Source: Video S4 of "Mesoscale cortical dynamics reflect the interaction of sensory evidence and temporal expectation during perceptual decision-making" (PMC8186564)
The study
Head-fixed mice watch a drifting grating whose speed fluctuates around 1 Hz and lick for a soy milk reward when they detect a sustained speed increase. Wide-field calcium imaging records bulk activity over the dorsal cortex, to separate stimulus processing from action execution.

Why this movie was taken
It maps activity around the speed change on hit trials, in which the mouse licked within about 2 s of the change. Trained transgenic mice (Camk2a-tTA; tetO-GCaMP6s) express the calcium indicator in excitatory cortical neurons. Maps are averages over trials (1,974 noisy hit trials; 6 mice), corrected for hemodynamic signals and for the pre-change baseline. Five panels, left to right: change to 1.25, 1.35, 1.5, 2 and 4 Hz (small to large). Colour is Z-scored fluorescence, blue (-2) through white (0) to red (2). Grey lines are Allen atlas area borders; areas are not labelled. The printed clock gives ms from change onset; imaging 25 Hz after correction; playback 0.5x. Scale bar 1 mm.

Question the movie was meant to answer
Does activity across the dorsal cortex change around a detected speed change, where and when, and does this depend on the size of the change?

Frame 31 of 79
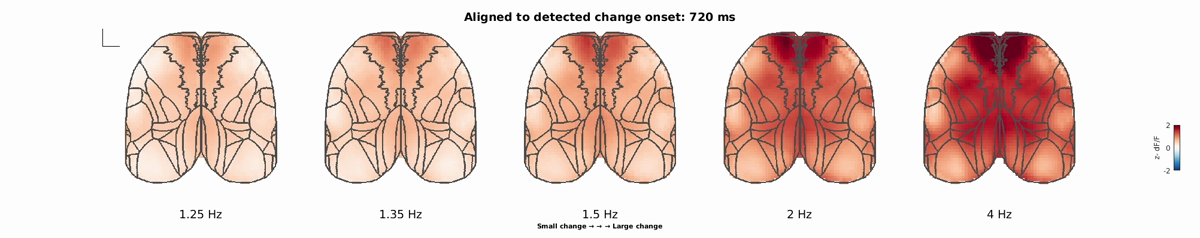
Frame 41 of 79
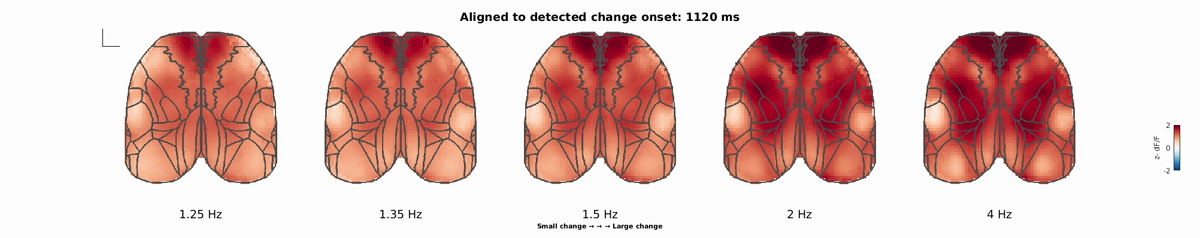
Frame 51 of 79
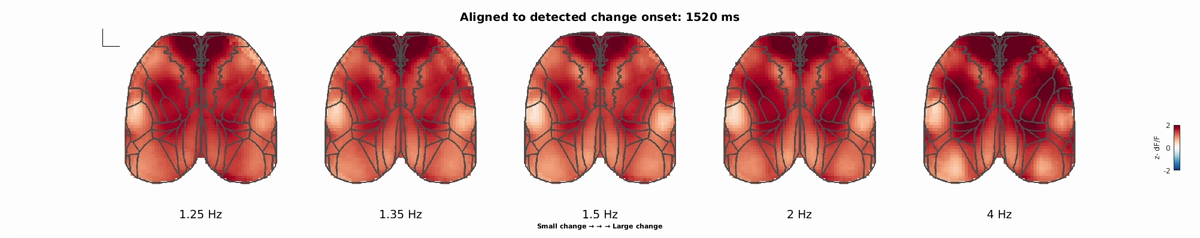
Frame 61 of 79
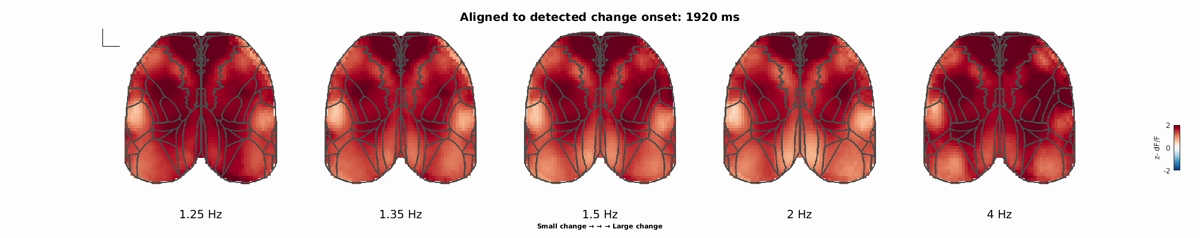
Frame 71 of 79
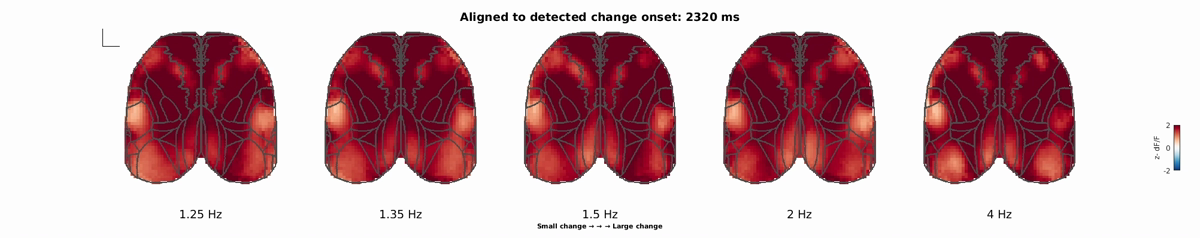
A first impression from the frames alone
A strip along the secondary/primary motor border and the probable whisker cortex become low together. Seen: a narrow paler strip along the jagged motor border emerges in both hemispheres at about 840-1120 ms at 4 Hz, between saturated medial frontal and motor-limb foci. It persists through most later frames and is not clear at 640 ms. Probable whisker cortex fades over a similar interval (about 0.7 to 0.5 Z). Established: in mice, whisker motor cortex lies near this border and is reciprocally connected with whisker somatosensory cortex. Inference: the two low zones may be one functional network, the whisker sensorimotor loop, that disengages or is inhibited during licking and consumption while limb and trunk cortex stay active. The notes treat the strip and the whisker region as separate easing areas.

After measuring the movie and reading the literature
Whisker cortex and probable whisker-motor patch decay first
After mice lick for a reward, touch cortex for the whiskers and a patch of motor cortex that probably controls them lose their activity sooner than the other areas measured, although whisker movement itself was not tracked.

When a trained mouse detects the speed change and licks, nearly the whole dorsal cortex lights up. The first reader saw a strip at the border of secondary and primary motor cortex pale together with lateral somatosensory cortex, and proposed that the two are the whisker sensorimotor loop.

Three tests the claim needs cannot be run on these averages: single-trial coupling, whisker tracking, and functional mapping of the strip. One that could be run went against a fixed link: in four lick-free panels the strip-barrel residual correlation is -0.69, 0.50, 0.44 and -0.43.

The observation itself holds, in a narrower form. In the main movie the strip lies below both flanks in 10 of 10 panel-hemispheres at 1120 ms. But a clear joint fall of strip and barrel cortex between 840 and 1200 ms occurs only at 4 Hz, and weakly at 2 Hz; for the smallest changes both still rise. At 4 Hz, retrosplenial and medial motor cortex fall about as much as barrel. Later 4 Hz frames are affected by clipping and a second rise.

Aligning to the lick makes it clearer, on largely the same trials. Strip and barrel cortex both reach half-decay before all six comparison areas in 10 of 10 panel-hemispheres, and at 1160 ms keep 22% and 21% of their peak, against 41% in retrosplenial, 47% in medial motor, 53% in visual and 71% in limb cortex. Residual correlation of the two is 0.96-1.00 in 5 of 5 panels, yet retrosplenial cortex correlates with barrel at 0.77-0.98, so the pair is not exclusive. Visual and retrosplenial cortex also reach near baseline by 1800 ms, and barrel's absolute drop is smaller than theirs. What is selective is early timing, not the final level.

The spot's 1.0-1.3 mm lateral position fits published whisker motor cortex, so that identity is probable but inferred. The cause is untested. By eye, printed maps show the clear white pair in 5 of 5 rewarded and 0 of 2 unrewarded columns at 1.04 s, but no-change barrel is still pale, early licks carry an air puff, and broad frontal cortex falls below baseline by 2.04 s in both. Less whisking during drinking, a reward signal, or general movement decay all remain possible. Nothing shows inhibition below baseline.

The paper plots these maps and the brief barrel trace (Figures 4C, S6B) without discussing them, and its area averages split the spot. The nearest paper opened, PMC6859494, maps the same areas; the early joint decay after rewarded licks is what remains as modestly new.

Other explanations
1. General decay network (about 30%): arousal, wheel stop or movement end, with retrosplenial and medial motor cortex included. For: their residuals correlate with barrel at 0.77-0.98 and wheel speed dips after hit licks. Against: retrosplenial and medial MOs reach half-decay later than strip and barrel in 10 of 10.

2. A gap between neighbours (about 20%): the strip is what is left between the licking focus and the limb focus. For: at 1.25-1.5 Hz in the main movie the strip rises, only less than its flanks. Against: in lick-aligned maps it has the largest drop in frontal cortex and 22% of peak left at 1160 ms.

3. Reward signal independent of whisking (about 15%). For: the clear white pair at 1.04 s is in 5 of 5 rewarded columns and 0 of 2 unrewarded ones, by eye in Fig 4C. Against: in both unrewarded columns barrel is still pale at 1.04 s for no-change, and a broad frontal region falls below baseline by 2.04 s; early licks add a cheek air puff.

4. Blood-flow or registration artefact (under 5%): bilateral, not vessel-shaped, 405 nm corrected; residual haemodynamic error cannot be excluded.

5. Colour clipping (under 5% for the effect): the key strip and barrel values are unclipped. It does distort 4 Hz after about frame 61.

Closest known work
NEAREST: PMC6859494 (opened, passages). Maps wS1, wM1 and tongue-jaw cortex in licking mice, with wM1 at about the position of this spot and apart from tongue-jaw motor cortex. Same areas; differs in that no joint early decay after rewarded licks appears in the passages read. That timing is what is left as new.

PMC8186564 (source, opened): plots the maps and the barrel trace, does not describe the pair.

PMC5798595 (opened, passages): stimulation maps wS1, wM1/wM2 and a posterior midline whisker zone, resembling the areas that decay together here; no licking or reward.

PMC8285666 (opened, passages): wS1 to wM1 sequence and transient orofacial suppression before licking; a different region and epoch.

PMC7332290 (opened, passages): licking bouts accompanied by whisker, limb and facial movement, which weighs against assuming that whisking simply stops with licking.

PMC10860602 (not opened): inputs behind whisking-related activity in wS1.

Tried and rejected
Exclusive two-area link: rejected, retrosplenial and medial MOs correlate with barrel at 0.77-0.98. Joint fall in every panel of the main movie: rejected, clear only at 4 Hz and weak at 2 Hz; only the relative low is in all panels. Active inhibition below baseline: not supported. 'Only whisker areas reach baseline': rejected, V1 and retrosplenial also do by 1800 ms. First seed analysis of mmc4/mmc8 used a wrong map scale and was redone; there a baseline colour mask removed some low-variance areas. Searches returned no direct match, but cover open titles and abstracts only.

